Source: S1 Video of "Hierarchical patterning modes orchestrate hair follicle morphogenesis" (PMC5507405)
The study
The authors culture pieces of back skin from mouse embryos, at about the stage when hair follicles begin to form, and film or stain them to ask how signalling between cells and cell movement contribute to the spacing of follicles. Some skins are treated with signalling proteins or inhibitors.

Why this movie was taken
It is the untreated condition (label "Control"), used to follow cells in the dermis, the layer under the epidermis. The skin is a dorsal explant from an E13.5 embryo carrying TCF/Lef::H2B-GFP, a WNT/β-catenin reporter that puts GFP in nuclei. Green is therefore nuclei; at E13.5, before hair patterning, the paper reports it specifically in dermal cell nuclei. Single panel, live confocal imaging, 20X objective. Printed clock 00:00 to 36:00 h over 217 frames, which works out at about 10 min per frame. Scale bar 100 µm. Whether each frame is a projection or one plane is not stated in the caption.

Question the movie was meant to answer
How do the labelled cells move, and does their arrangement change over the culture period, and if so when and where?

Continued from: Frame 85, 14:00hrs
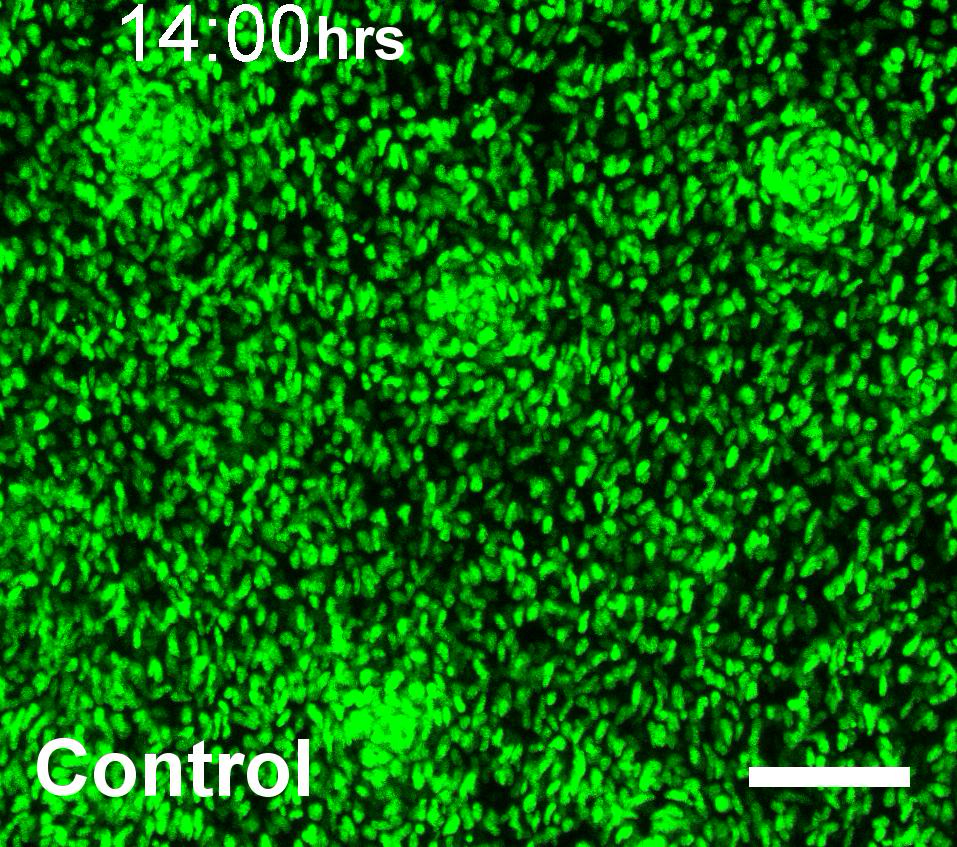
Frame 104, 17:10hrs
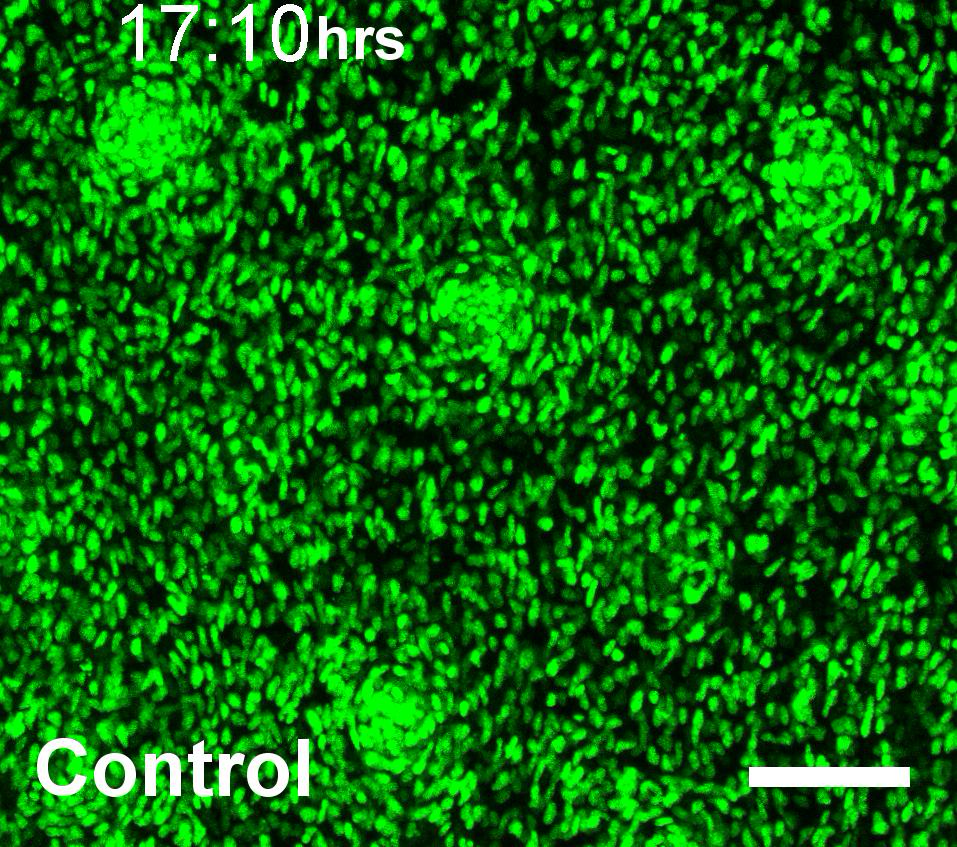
The dermal condensates are still compacting, and recruitment now seems to include further sites. Cores at the upper left and centre become denser by 15:40–17:10. The lower cluster changes most in organisation: by 17:10 its irregular core has become a rounded body about 55 µm across, with curved rows of nuclei around it, resembling the earlier upper-right arrangement. Cells are probably packing around a cohesive core, through adhesion or contraction. The upper-right cluster loses some of its concentric order as small gaps and rounder nuclei appear inside, so packing continues to rearrange.

A crowd at the right edge becomes clearer from about 15:00, and a weaker one in the lower right, with a small ring, from about 16:10. The latter lies about 200 µm from the central and lower clusters, where a spacing mechanism could permit another condensate. Nuclei within 70 µm of this focus drift inward by about 0.4 µm per hour, as they do in the open ground left of centre, where no crowd is distinct yet. Cell convergence therefore seems to come before visible crowding at the later sites. The number of nuclei in the ground between the older clusters stays steady, so this recruitment does not visibly drain the mesenchyme.

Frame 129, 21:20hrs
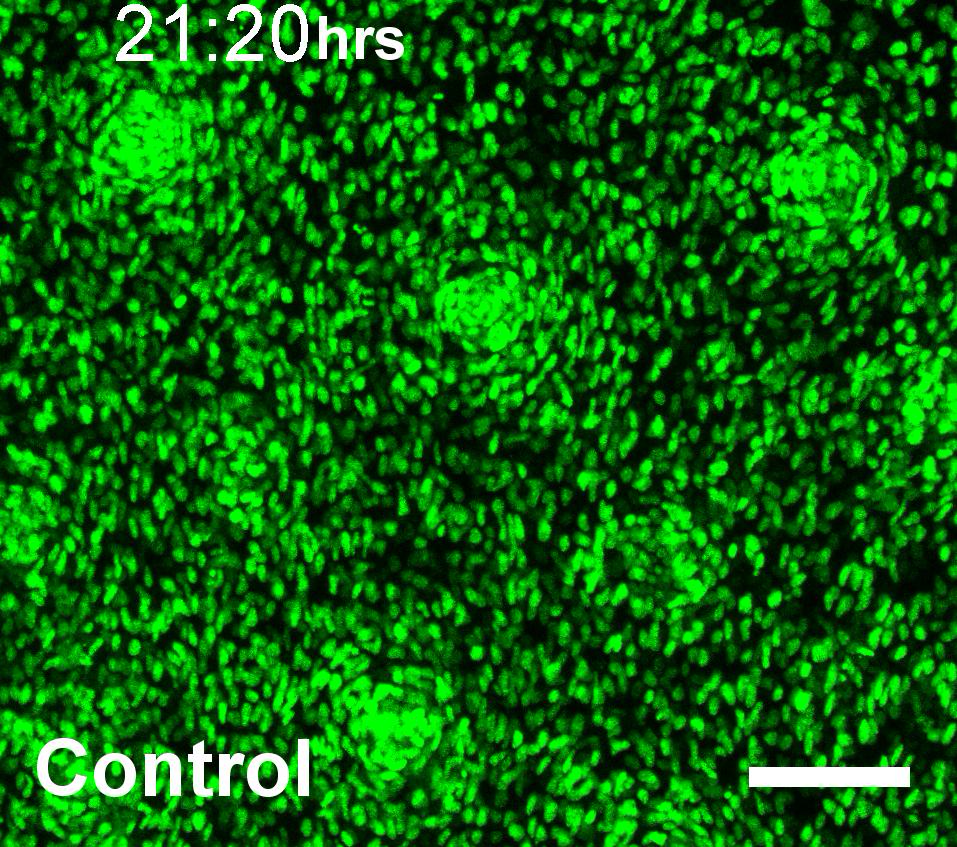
The dermis is adding condensates between the established ones, so patterning is staggered rather than a single event. Two crowds on the left, one at the edge and one further in, emerge gradually and are clearest at 20:40–21:20. The inner one lies about 180–210 µm from the upper-left, central and lower clusters, in the ground they left open. The lower-right focus strengthens too: its small ring is replaced by an arc of bright nuclei around a dimmer middle, about 80 µm across. Around the inner-left and lower-right sites, nuclei drift inward by about 0.5 µm per hour, while the drift toward the four older cores has nearly stopped. Recruitment has thus shifted to the younger sites. Each condensate probably inhibits recruitment nearby, and new ones form where that influence is weakest; depletion of cells is less likely, because nuclei in the open ground remain as numerous as at the start.

The older clusters hold their sites while their packing keeps changing. By 21:20 the centre has a compact core flanked by curved rows of elongated nuclei, whereas the lower cluster loses its neat rounded outline. Nuclei beside the central core lie mostly along its edge, which suggests cells wrapping around it more than streaming straight in.

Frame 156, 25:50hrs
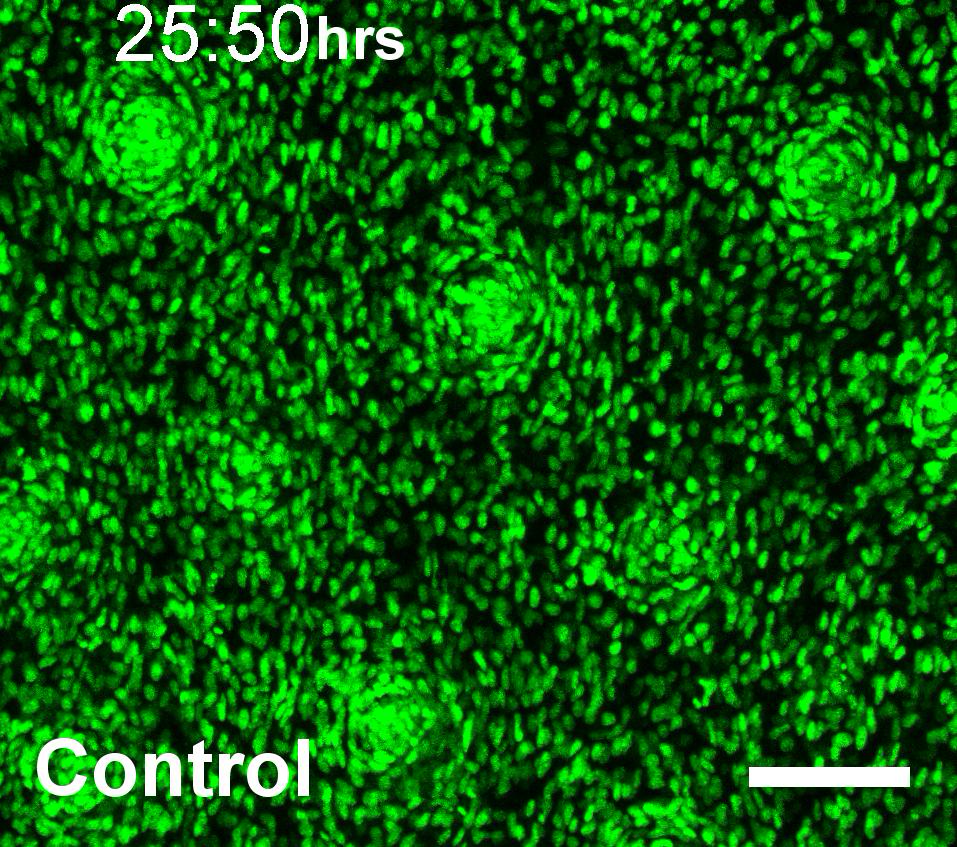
The condensates are maturing out of step: the older ones tighten the shells of cells around a dense core, while the younger ones are still building cores. Elongated nuclei already lay along the rims, but from about 23:40 this order sharpens around the upper-left and central cores; the upper-right keeps the concentric arcs it already had. Arriving cells probably flatten against a cohesive core as adhesion or contraction retains them; cells circling the core, or compression by its growth, could give the same alignment.

The inner left focus tightens to a core about 30 µm across by 23:40 and keeps it, gaining tangential nuclei of its own, and the lower-right one fills its dim middle, so that arc was a condensate still assembling. The right-edge cluster also becomes more compact. All hold their sites, and the ground between them still contains as many WNT-responsive cells as before. Net inward drift is now weak everywhere, below about 0.2 µm per hour, so cores change mainly by repacking. H2B-GFP cannot exclude added reporter induction. Crowding near the lower-left corner and bottom edge may mark further sites.

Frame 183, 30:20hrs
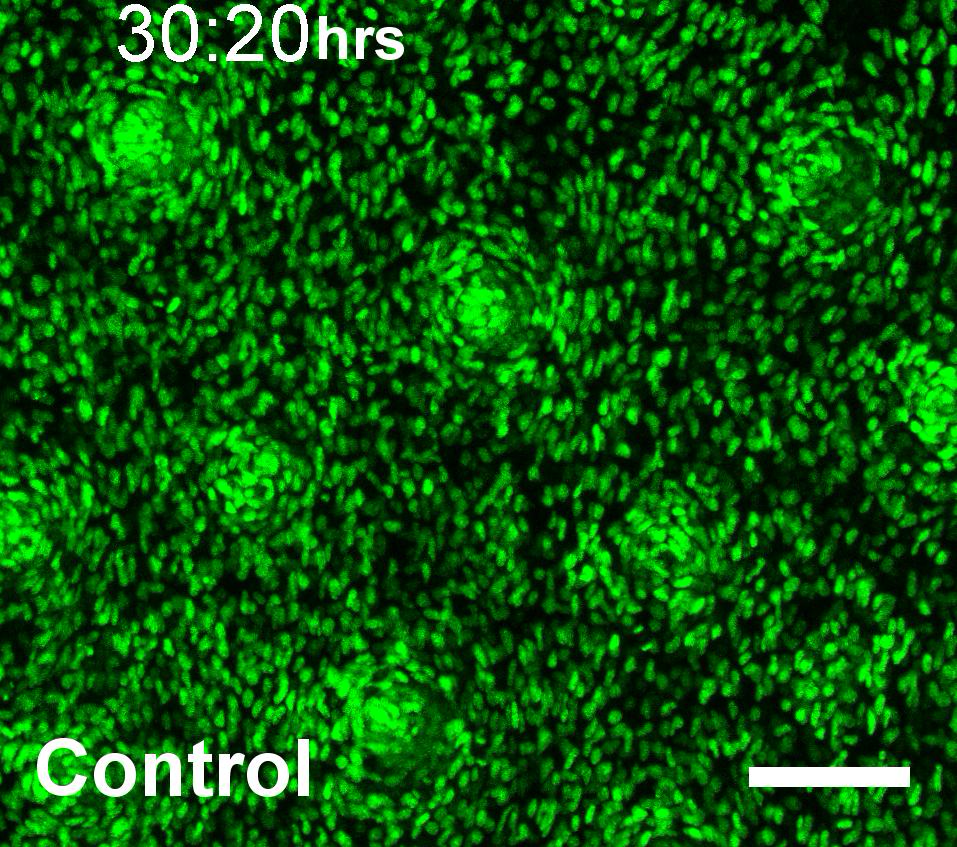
The four oldest condensates are becoming lopsided, probably as follicle buds begin to press into the dermis beside them. In the upper-right condensate, bright nuclei crowd to one side by 28:00–28:50, and by 30:20 a smooth, dim area roughly 45 µm across lies beside them, enclosed by rim cells. The lower condensate shows a similar area, hinted at earlier and clearer from 28:00; the upper-left follows by 29:40, and the centre more weakly. All are offset in roughly the same direction, which argues against random loss of cells. Mouse follicles tilt under planar cell polarity, with the condensate at the bud's leading edge, so these areas may be reporter-poor epithelium; a depth shift or falling reporter remains possible.

The younger condensates are still assembling: the inner-left broadens into a rounded group and the lower-right gains curved rows of nuclei. A looser crowd beyond it may be another late site. The established sites hold position, so maturation remains staggered.

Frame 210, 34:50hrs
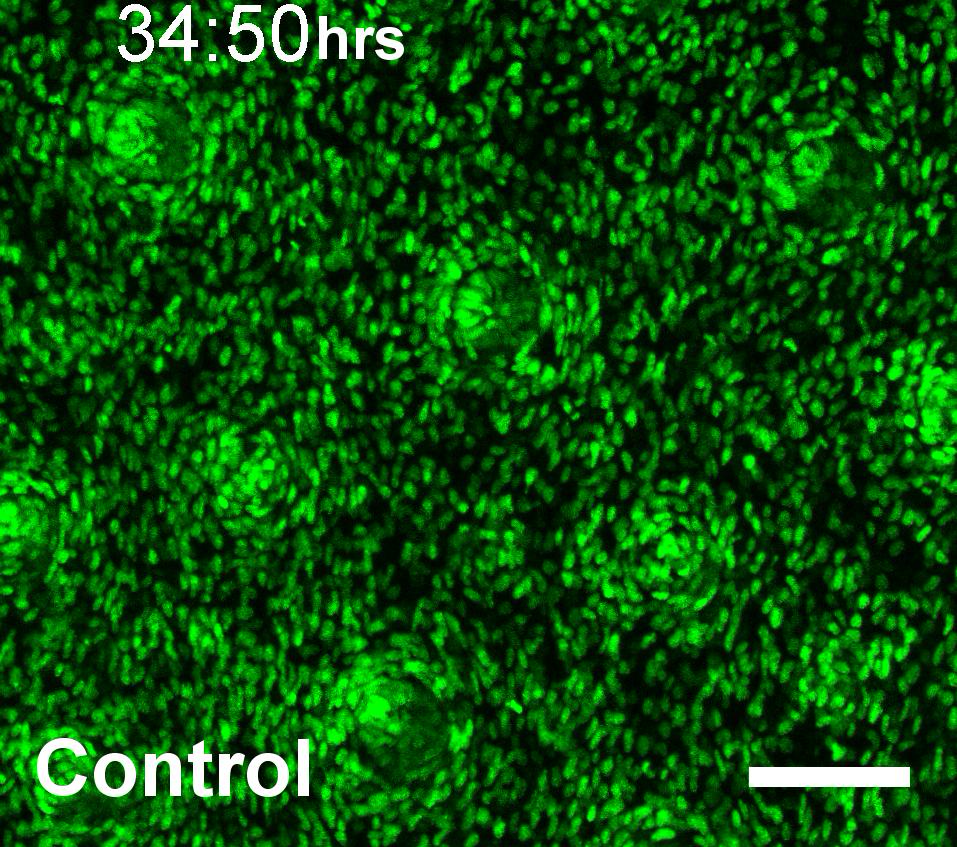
The four oldest condensates now share the same polarised layout, which strengthens the reading that follicle buds are growing at a tilt. The centre, the least certain before, develops a smooth, dim area about 40 µm wide by about 32:30, sharply bordered by its bright core at 34:50. The lower and upper-left areas also become better outlined. In all four, the core lies on the same side and elongated nuclei curve around the other. Epithelial cells, which lack the reporter at the start, probably fill the dim areas, with the condensate at the bud's leading edge; in mouse embryos generally, invaginated placodes come to hold condensate cells in an anterior pocket (PMC6107334).

The upper-right core reorganises twice. From about 31:00 to 33:30 its elongated nuclei stand side by side, fanned against the dim area, and by 34:30 they have closed into a ring about 25–30 µm across. Cells may be rounding up in a pocket of the bud, or deeper growth may bring a different level of the core into view.

The younger lower-right condensate gains a compact centre within concentric arcs but no clear dim side, so it trails. Beyond it, the late crowd persists and tightens slightly. A faint group between the inner-left and lower-right condensates, visible from about 32:40, is too weak to call.

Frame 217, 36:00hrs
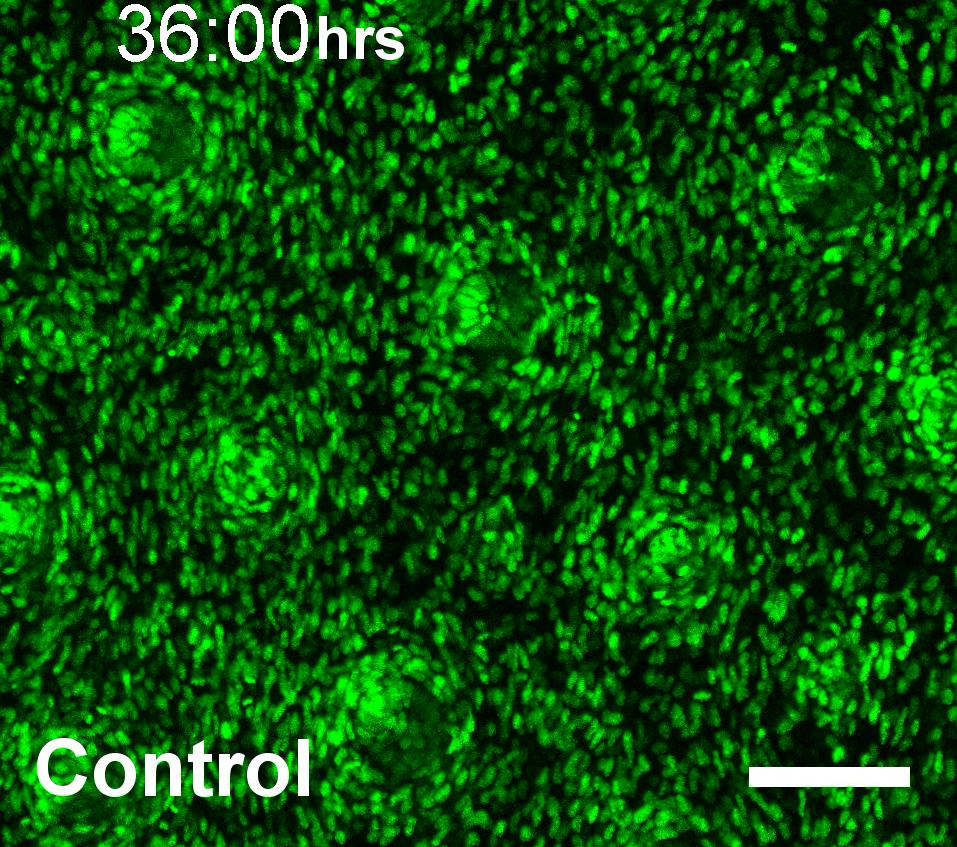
The dermal cells end the film as a staggered array of condensates, with the oldest four keeping their tilted-bud layout. The upper-right core's small ring gives way by 35:50–36:00 to elongated nuclei fanned along the edge of the dim area, now about 55 µm long and crisply bordered. This is much the arrangement seen at 31:00–33:30, so the ring was a passing stage or a different level of the same core. The centre shows a similar fan. Condensate cells are probably packing side by side against the bud epithelium.

The younger inner-left and lower-right condensates become rounder, with tight cores inside concentric nuclei, but still lack a clear dim side. The faint group between them persists and is slightly clearer, making a late site more plausible.

Between the upper-right and right-edge condensates, a nucleus condenses to a bright bar at 34:50, splits into two parallel bars at 35:00 and leaves two daughters by 35:10–35:30. Cells between condensates therefore still divide, as they have throughout the film, which probably keeps the ground populated while some of its cells are drawn off. Local division alone does not explain the pattern: nuclei drift toward the first sites from about 5:30, mostly before 11 h, and toward the later ones from about 11 h, which best fits migration and retention.

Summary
Dermal fibroblast-like cells that have responded to WNT/β-catenin turn from a dispersed mesenchyme into a spaced array of condensates. Until about 5 h they jostle, divide and exchange neighbours, and gaps and small groups come and go. From about 5:30 nuclei begin to edge toward a few crowded patches, which tighten from about 8 h and by 11 h form four likely dermal condensates, the central one about 210–265 µm from each of the others. These hold position as they compact, and from 11–12:30 elongated nuclei line their rims, most strikingly by 25:50. Further condensates assemble in the open ground from about 15–21 h, so patterning is staggered. From about 27–28 h a smooth, reporter-poor area appears beside each of the four oldest cores, always on the same side. This is probably tilted follicle-bud epithelium with the condensate at its leading edge. Local attraction or adhesion probably biases and captures wandering cells, while each condensate may limit recruitment nearby; the movie shows neither signal directly.

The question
The movie answers both parts. Labelled cells fill the dermis without regular spacing at 00:00 and 05:30, form four foci by 11:10, and at 25:50 and 36:00 form a larger array with newer condensates between the first ones. Sites stay put once established. Many nuclei can be followed for hours. They wander 2–3 µm in an hour, and near the first four sites a small inward bias of 0.5–1 µm per hour appears between 5:30 and 11 h, reaching roughly 70–110 µm out, then fades. A similar bias of about 0.5 µm per hour appears at two later sites between 11 and 21 h, beginning before they are visibly crowded. Points elsewhere in the dermis show no such convergence. Gathering is thus a biased random crawl over short distances, not long-range streaming, in line with directed migration of condensate cells in other explants (PMC6107334). The ground between condensates keeps its number of nuclei, and divisions are seen there throughout. Nuclei inside the bright cores overlap too much to count or follow reliably, so depth shifts, division or added reporter induction could still contribute there.

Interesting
1. The four oldest condensates share one polarity by 36:00. Tissue-wide planar polarity may survive in the explant and align the buds. The shared offset is clear; its cause is a guess. Mice with the *Celsr1* Crsh mutation have misaligned follicles (PMC7857726), so staining for epithelium and repeating with such skin would test it.

2. Nuclei around the first four cores lie along the rim from 11–12:30, soon after the cores form and long before the buds appear. Cells may flatten as they are retained, circle the core, or be compressed by its growth. I am confident of the alignment, not the mechanism. Sparse membrane labelling with tracking, plus myosin inhibition or laser cuts at the rim, would separate these.

3. Cells between condensates look dimmer at 36:00 than at 00:00, while cores stay relatively bright. In the second half of the film, nuclei followed for 6 h there lose about 8–9% of their brightness, against 12–14% for that whole population, so bleaching or turnover of the label probably explains most of the loss. Dilution of H2B-GFP by division may add the rest, since condensate cells leave the cell cycle while those between keep dividing (PMC6107334); falling WNT response, or cell overlap in the cores, remains possible. My confidence in the split is low. A short-lived WNT reporter, *Axin2* staining and a constitutive H2B control would test it.

